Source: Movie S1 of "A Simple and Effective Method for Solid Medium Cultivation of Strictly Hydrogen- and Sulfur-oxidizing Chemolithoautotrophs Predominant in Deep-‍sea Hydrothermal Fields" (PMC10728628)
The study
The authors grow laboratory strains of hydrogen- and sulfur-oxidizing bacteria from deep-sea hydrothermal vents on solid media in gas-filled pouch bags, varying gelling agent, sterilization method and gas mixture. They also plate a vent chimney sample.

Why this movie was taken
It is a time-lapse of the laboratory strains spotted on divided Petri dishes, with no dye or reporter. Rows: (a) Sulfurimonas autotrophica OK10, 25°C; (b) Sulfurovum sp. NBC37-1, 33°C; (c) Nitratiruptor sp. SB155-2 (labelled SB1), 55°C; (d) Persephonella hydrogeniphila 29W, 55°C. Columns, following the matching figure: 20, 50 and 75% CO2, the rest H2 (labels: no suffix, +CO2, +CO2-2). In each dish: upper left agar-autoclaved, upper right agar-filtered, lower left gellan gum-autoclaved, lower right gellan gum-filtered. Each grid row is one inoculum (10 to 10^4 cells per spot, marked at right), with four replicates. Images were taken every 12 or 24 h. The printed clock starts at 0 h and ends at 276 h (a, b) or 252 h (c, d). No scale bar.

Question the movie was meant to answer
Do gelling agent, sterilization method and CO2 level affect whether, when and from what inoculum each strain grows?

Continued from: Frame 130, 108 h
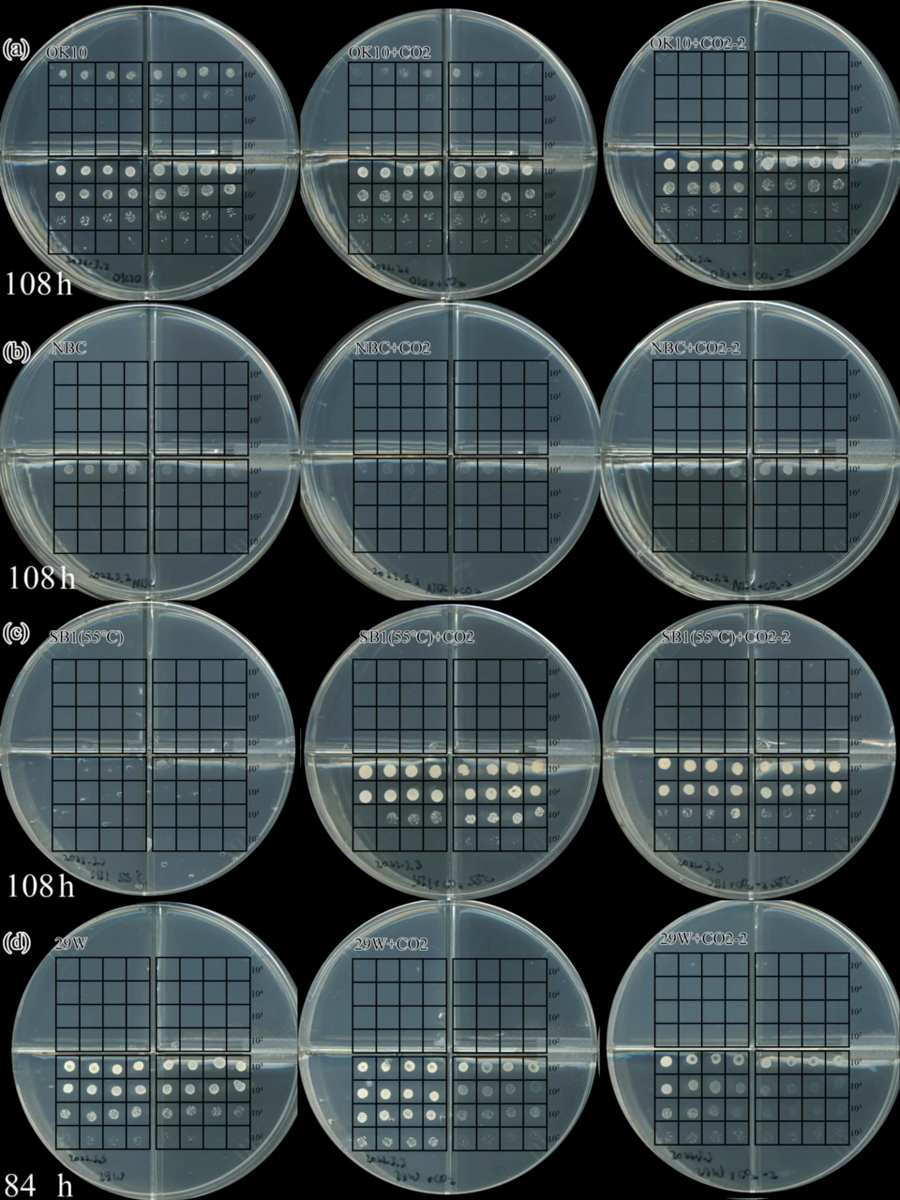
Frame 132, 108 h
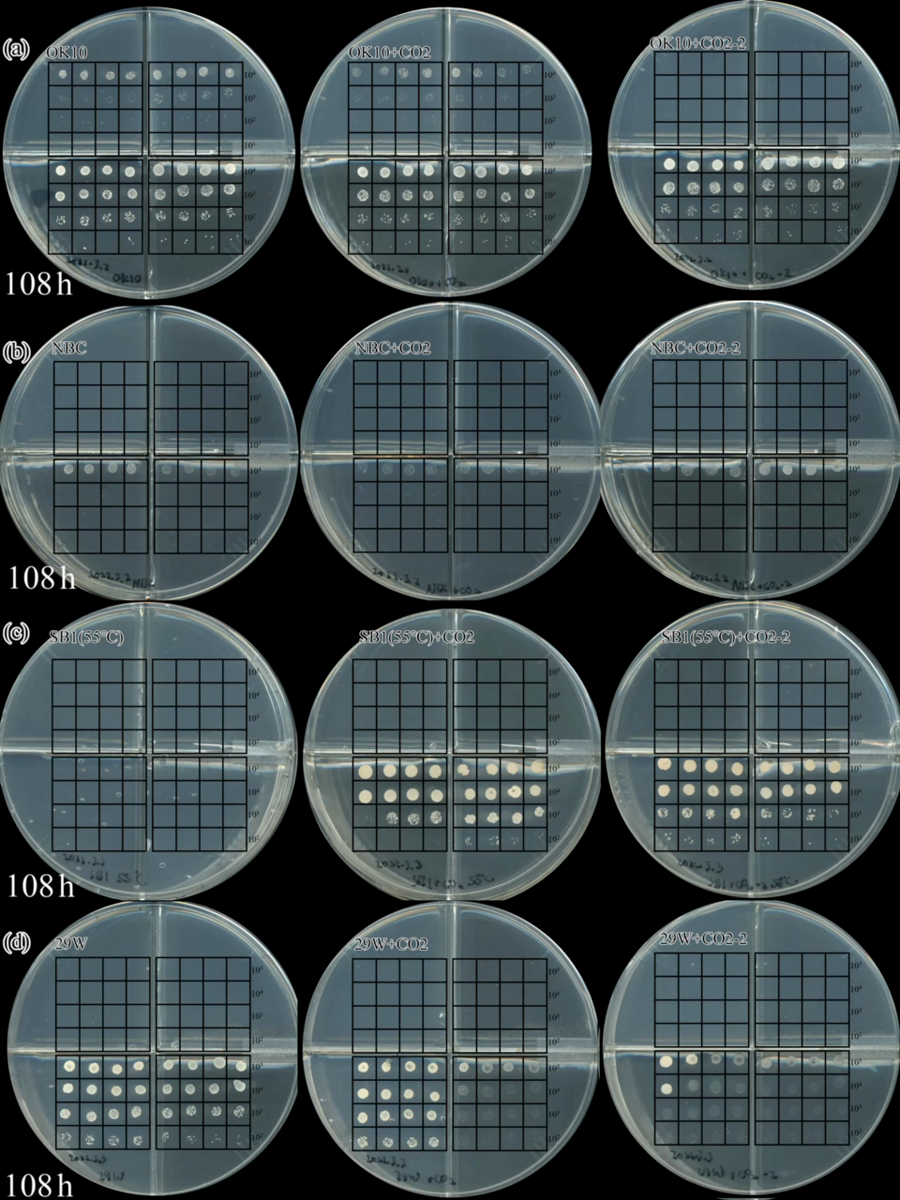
*Persephonella* now diverges by medium. At 20% CO2 its sparsest gellan spots grow into clearer colony clusters on both preparations, while at 50% autoclaved gellan keeps four dense dilutions. Yet the thinning seen at 84 h has spread: lawns on filtered gellan at 50 and 75%, and most on autoclaved gellan at 75%, are fainter, while the spots at one corner of that last quadrant have turned fully opaque. Bright neighbours in the same dish argue against lighting alone; cells may be lysing or washing out in surface moisture, or light-scattering material such as sulfur may be dissolving. Early growth at high CO2 therefore did not guarantee a lasting lawn.

*Nitratiruptor*'s fourth dilution enlarges into separate colonies on filtered gellan at 50% and on both gellans at 75%, so spots of about 100 cells can found colonies. Its plateau applies only to the dense lawns; 20% still shows no lasting growth.

*Sulfurimonas* strengthens on 50% agar, with a faint second dilution and separate points in the third; two points even sit in one fourth-dilution square of about ten cells. Agar at 75% stays blank. *Sulfurovum*'s gellan discs thicken only slightly, and possible first points appear in its second dilution at 50%.

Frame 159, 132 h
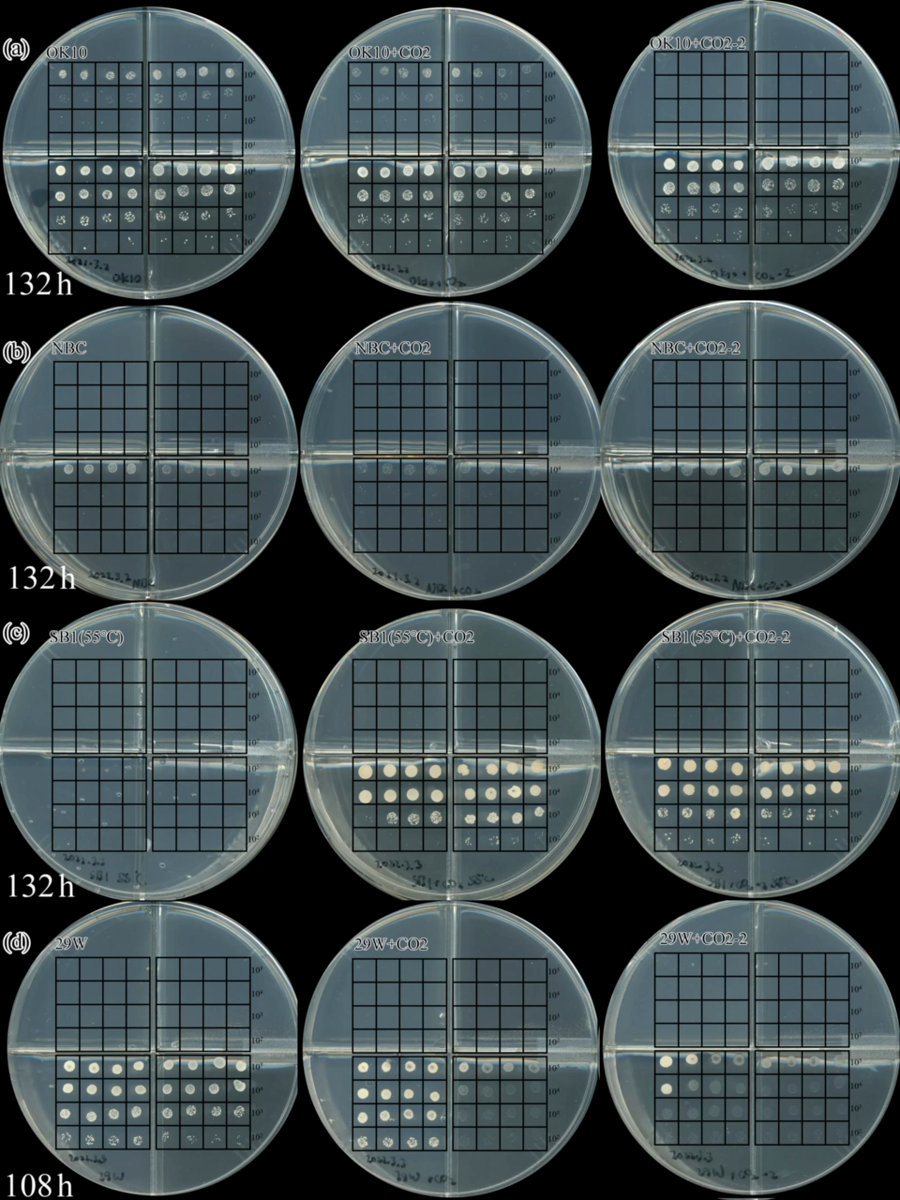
None of the four bacteria visibly changed, and this standstill again says little about growth. *Sulfurimonas*, *Sulfurovum* and *Nitratiruptor* are now labelled 132 h, but their lawns and separate colonies match the 108 h view, down to stray specks on the gel. Those photographs have probably been carried over under the new label, while *Persephonella* is still labelled 108 h.

*Sulfurovum*'s thin gellan lawns are far from dense, so a simultaneous stop across all its dishes is unlikely. Its nearly blank second dilution, *Sulfurimonas*'s blank agar at 75% CO2 and *Nitratiruptor*'s failure at 20% therefore gain no further support as true inhibition.

The repeated view does show *Nitratiruptor* founding colonies unevenly: on autoclaved gellan at 50% CO2, one third-dilution replicate remains nearly empty, with only a few small points, beside three with many colonies. Perhaps only a small fraction of plated cells succeeds there, or that patch of gel is locally unfavourable.

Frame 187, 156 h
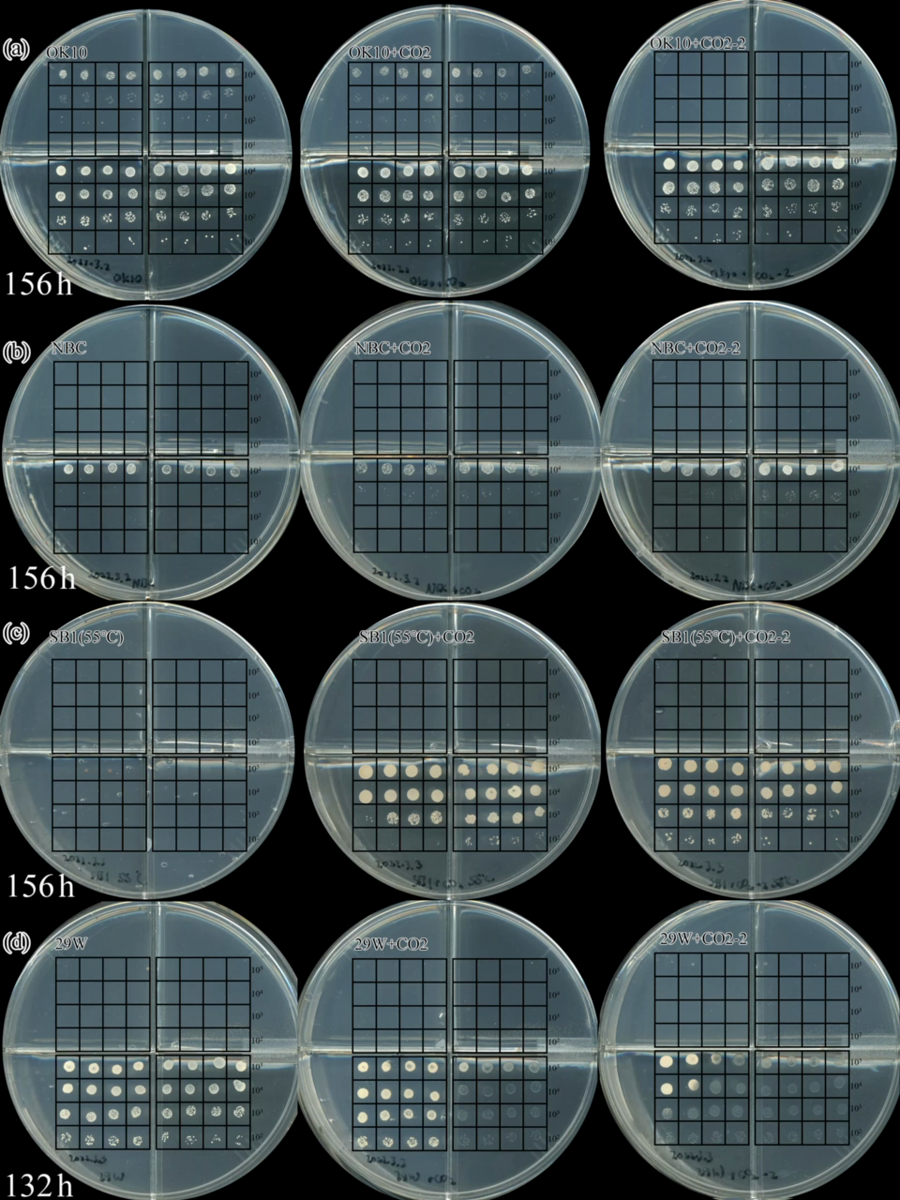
*Sulfurovum* has not stopped. Its densest gellan lawns thicken strongly in all three gases, and the second dilution now shows separate faint points at 50% on both gellans and at 75%, clearest on filtered gellan, with a few even in the third at 50%. Sparser cells were therefore probably slow rather than dependent on a crowd, though their long delay still allows poor survival. At 20% the second dilution has no convincing colonies yet.

*Sulfurimonas* enlarges its agar colonies at 20 and 50%, down to the third dilution, but 75% agar remains blank while its gellan colonies enlarge. Agar and high CO2 together now look like a strong block. *Nitratiruptor*'s sparse colonies grow beside mature lawns, and 20% still fails. These three views are labelled 156 h but probably date from nearer 132 h.

*Persephonella*, labelled 132 h, partly regains density on autoclaved gellan at 75%: a faded second-dilution spot becomes partly opaque beside its bright neighbour. Such patchy recovery weakens complete lysis as the explanation; surviving cells may be regrowing, or scattering material such as sulfur may be redepositing. The lawns on filtered gellan at 50 and 75% stay thin.

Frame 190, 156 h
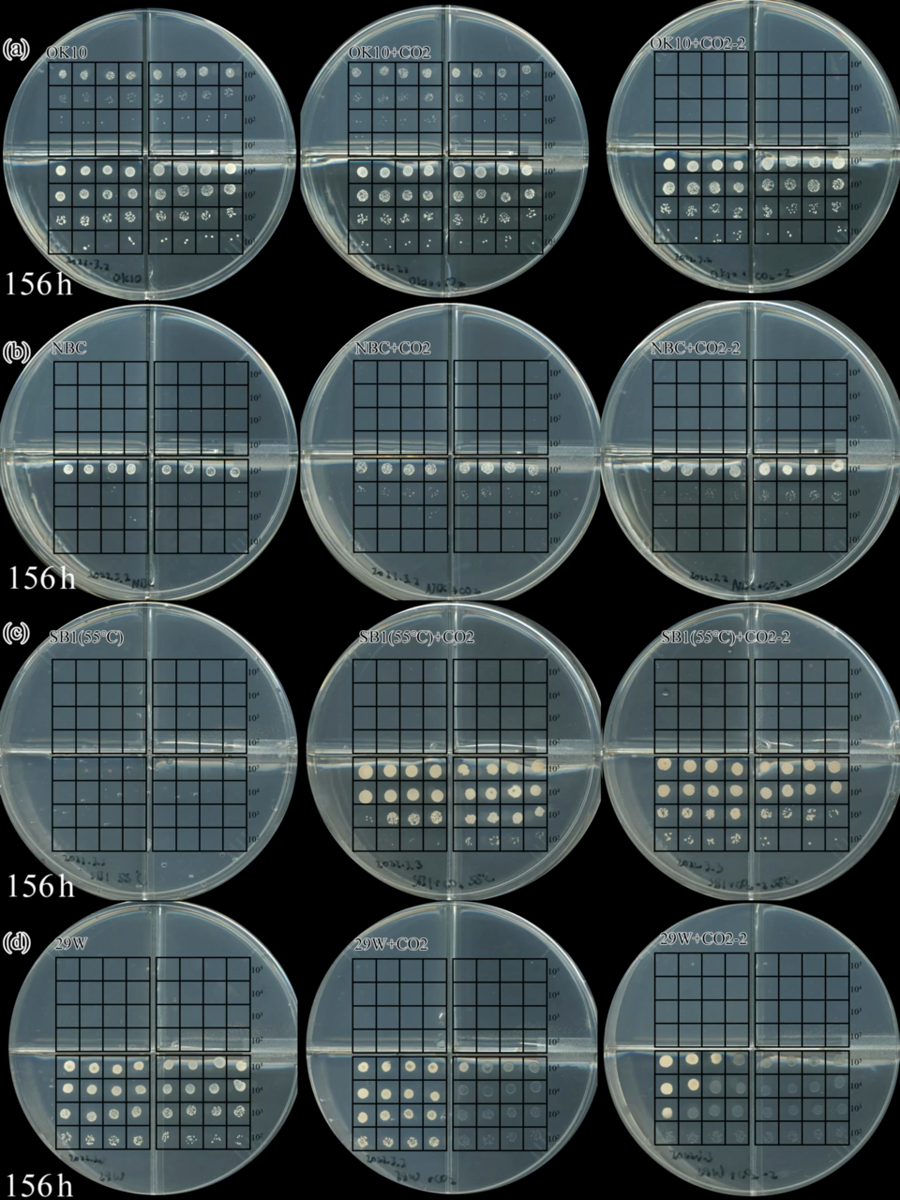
*Persephonella* shows the most informative change: on autoclaved gellan at 75% CO2, opacity spreads from the bright corner to adjoining spots. The half-opaque second-dilution spot is now whole, and neighbours in the first and third dilutions turn dense, while those farther in stay thin. Because this advance crosses dilution rows, local conditions probably control it more than starting cell number. Gel drying or sulfur redeposition fits this better than independent regrowth, though regrowth along a gradient of moisture or gas remains possible. Filtered gellan at 50 and 75% stays thin.

*Sulfurovum*'s second dilution becomes clearer at 50 and 75% CO2, chiefly on filtered gellan, confirming slow growth from fewer cells. At 20% only a few isolated points appear, on both gellans, and two of the clearest lie in the third dilution on autoclaved gellan; founding there seems rare rather than absent, though gel flecks are not yet excluded.

*Sulfurimonas*'s separate points in the third agar dilution sharpen at 20 and 50%, so sparse cells overcome agar's delay there, while 75% agar stays blank. *Nitratiruptor* barely changes, and 20% still shows no convincing growth.

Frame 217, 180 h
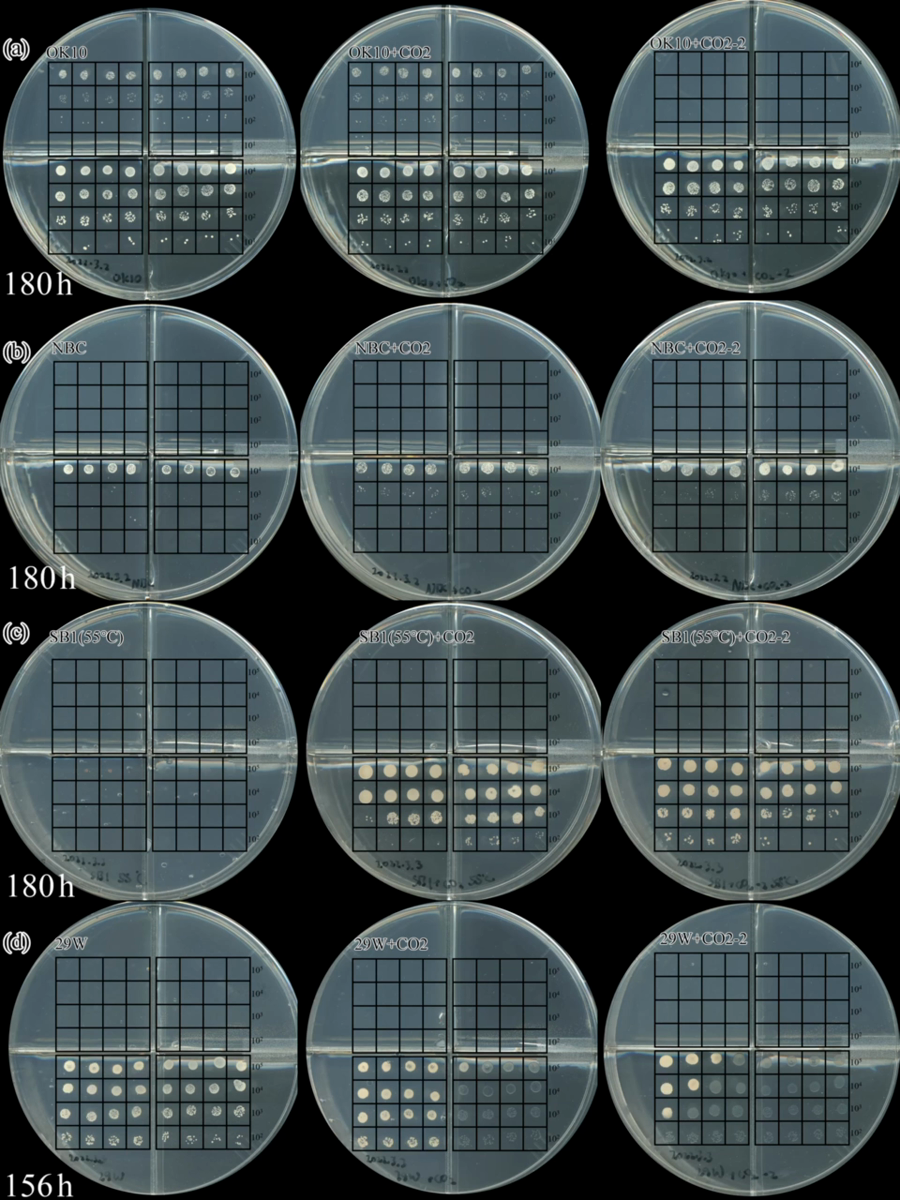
None of the four bacteria visibly changed, and the pause is better read as missing observation than as arrest. *Sulfurimonas*, *Sulfurovum* and *Nitratiruptor* are now labelled 180 h, but their lawns and separate colonies match the 156 h view, so those photographs have probably been carried over again; *Persephonella* is still labelled 156 h, and its patchy opacity at 75% CO2 has not spread further.

The populations that were still growing at the last real comparison, *Sulfurovum*'s second dilution on gellan at 50 and 75% and *Sulfurimonas*'s third on agar at 20 and 50%, would be unlikely to stop together. *Sulfurimonas*'s blank agar at 75% and *Nitratiruptor*'s failure at 20% therefore gain no new support as lasting blocks. Most pale specks in *Nitratiruptor*'s 20% dish are irregular and do not repeat across replicate squares. Two compact points in the densest autoclaved gellan squares sit where faint marks already lay at 0 h and have become more distinct since, so they may be gel punctures or rare, confined growth; no lawn surrounds them.

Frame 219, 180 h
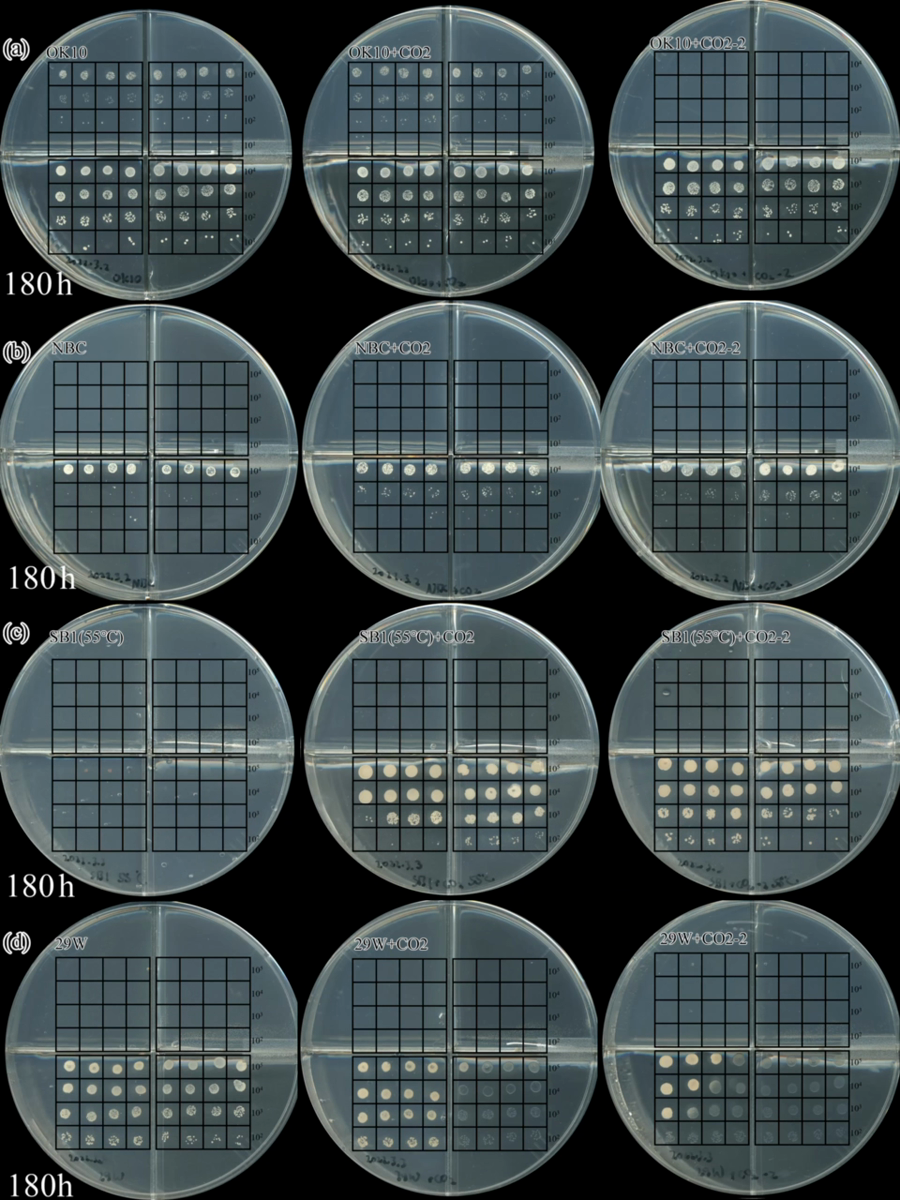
*Sulfurovum* resumes visible growth, supporting the view that the preceding stillness was carried-over photographs. At 50 and 75% CO2, its second gellan dilution sharpens into grainy clusters, now plain on autoclaved gellan at 50% as well as on filtered gellan. Separate points in the third dilution at 50% also sharpen, so a crowd is probably not required there. Once founder cells are far enough apart, each must build its own visible colony, so further dilution should reduce colony number more than it delays appearance. At 20%, the densest lawns brighten but only a few separate points mark the second and third dilutions. Its sparse cells therefore do better with more CO2, although inoculum variation or poor survival at 20% remains possible.

*Sulfurimonas* slightly strengthens its sparse agar colonies at 20 and 50%, while agar at 75% stays blank. *Nitratiruptor* changes little and still fails at 20%. *Persephonella*, now also labelled 180 h, keeps extending its opacity at 75% on autoclaved gellan: the second replicate of the third dilution roughly doubles in brightness, and one edge of the third replicate of the second dilution begins to whiten, both next to spots that were already dense.

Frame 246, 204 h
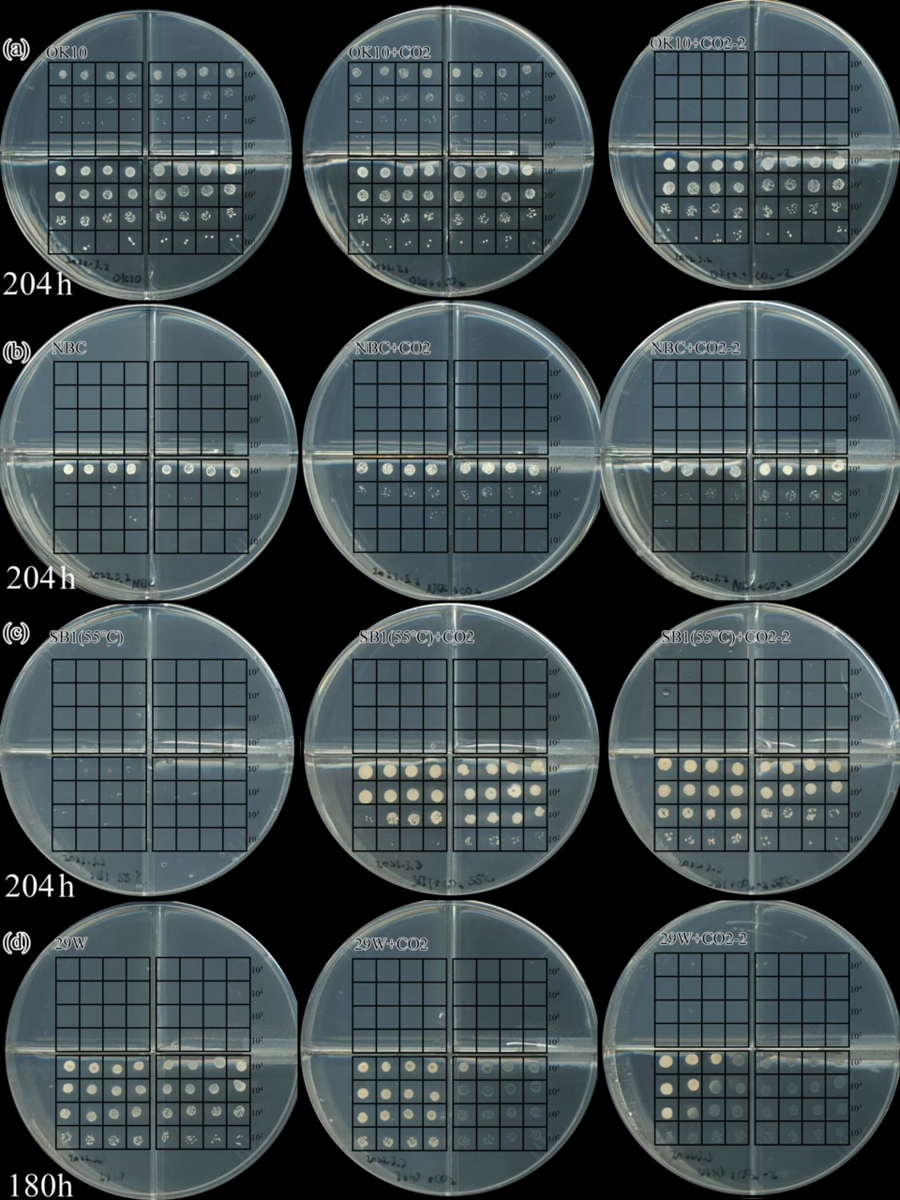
None of the four bacteria visibly grew, and this is probably missing observation again. *Sulfurimonas*, *Sulfurovum* and *Nitratiruptor* are now labelled 204 h, but their lawns and sparse colonies match the 180 h view, and *Persephonella* is still labelled 180 h. Neither the blank *Sulfurimonas* agar at 75% CO2 nor *Nitratiruptor*'s failure at 20% gains support as a permanent block.

The repeated view does show how few cells found colonies. At 20% CO2, *Sulfurimonas*'s sparsest gellan squares hold from none to a few separate colonies, the scatter expected when about ten cells are delivered and each succeeds or fails by chance. If that nominal count is right, only a minority probably founded colonies.

*Sulfurovum* at 20% shows the same chance scatter at much higher inocula: squares of nominally 1,000 cells hold from none to about five points, and the third dilution has a few on autoclaved gellan. Founding there is probably far rarer than for *Sulfurimonas*.

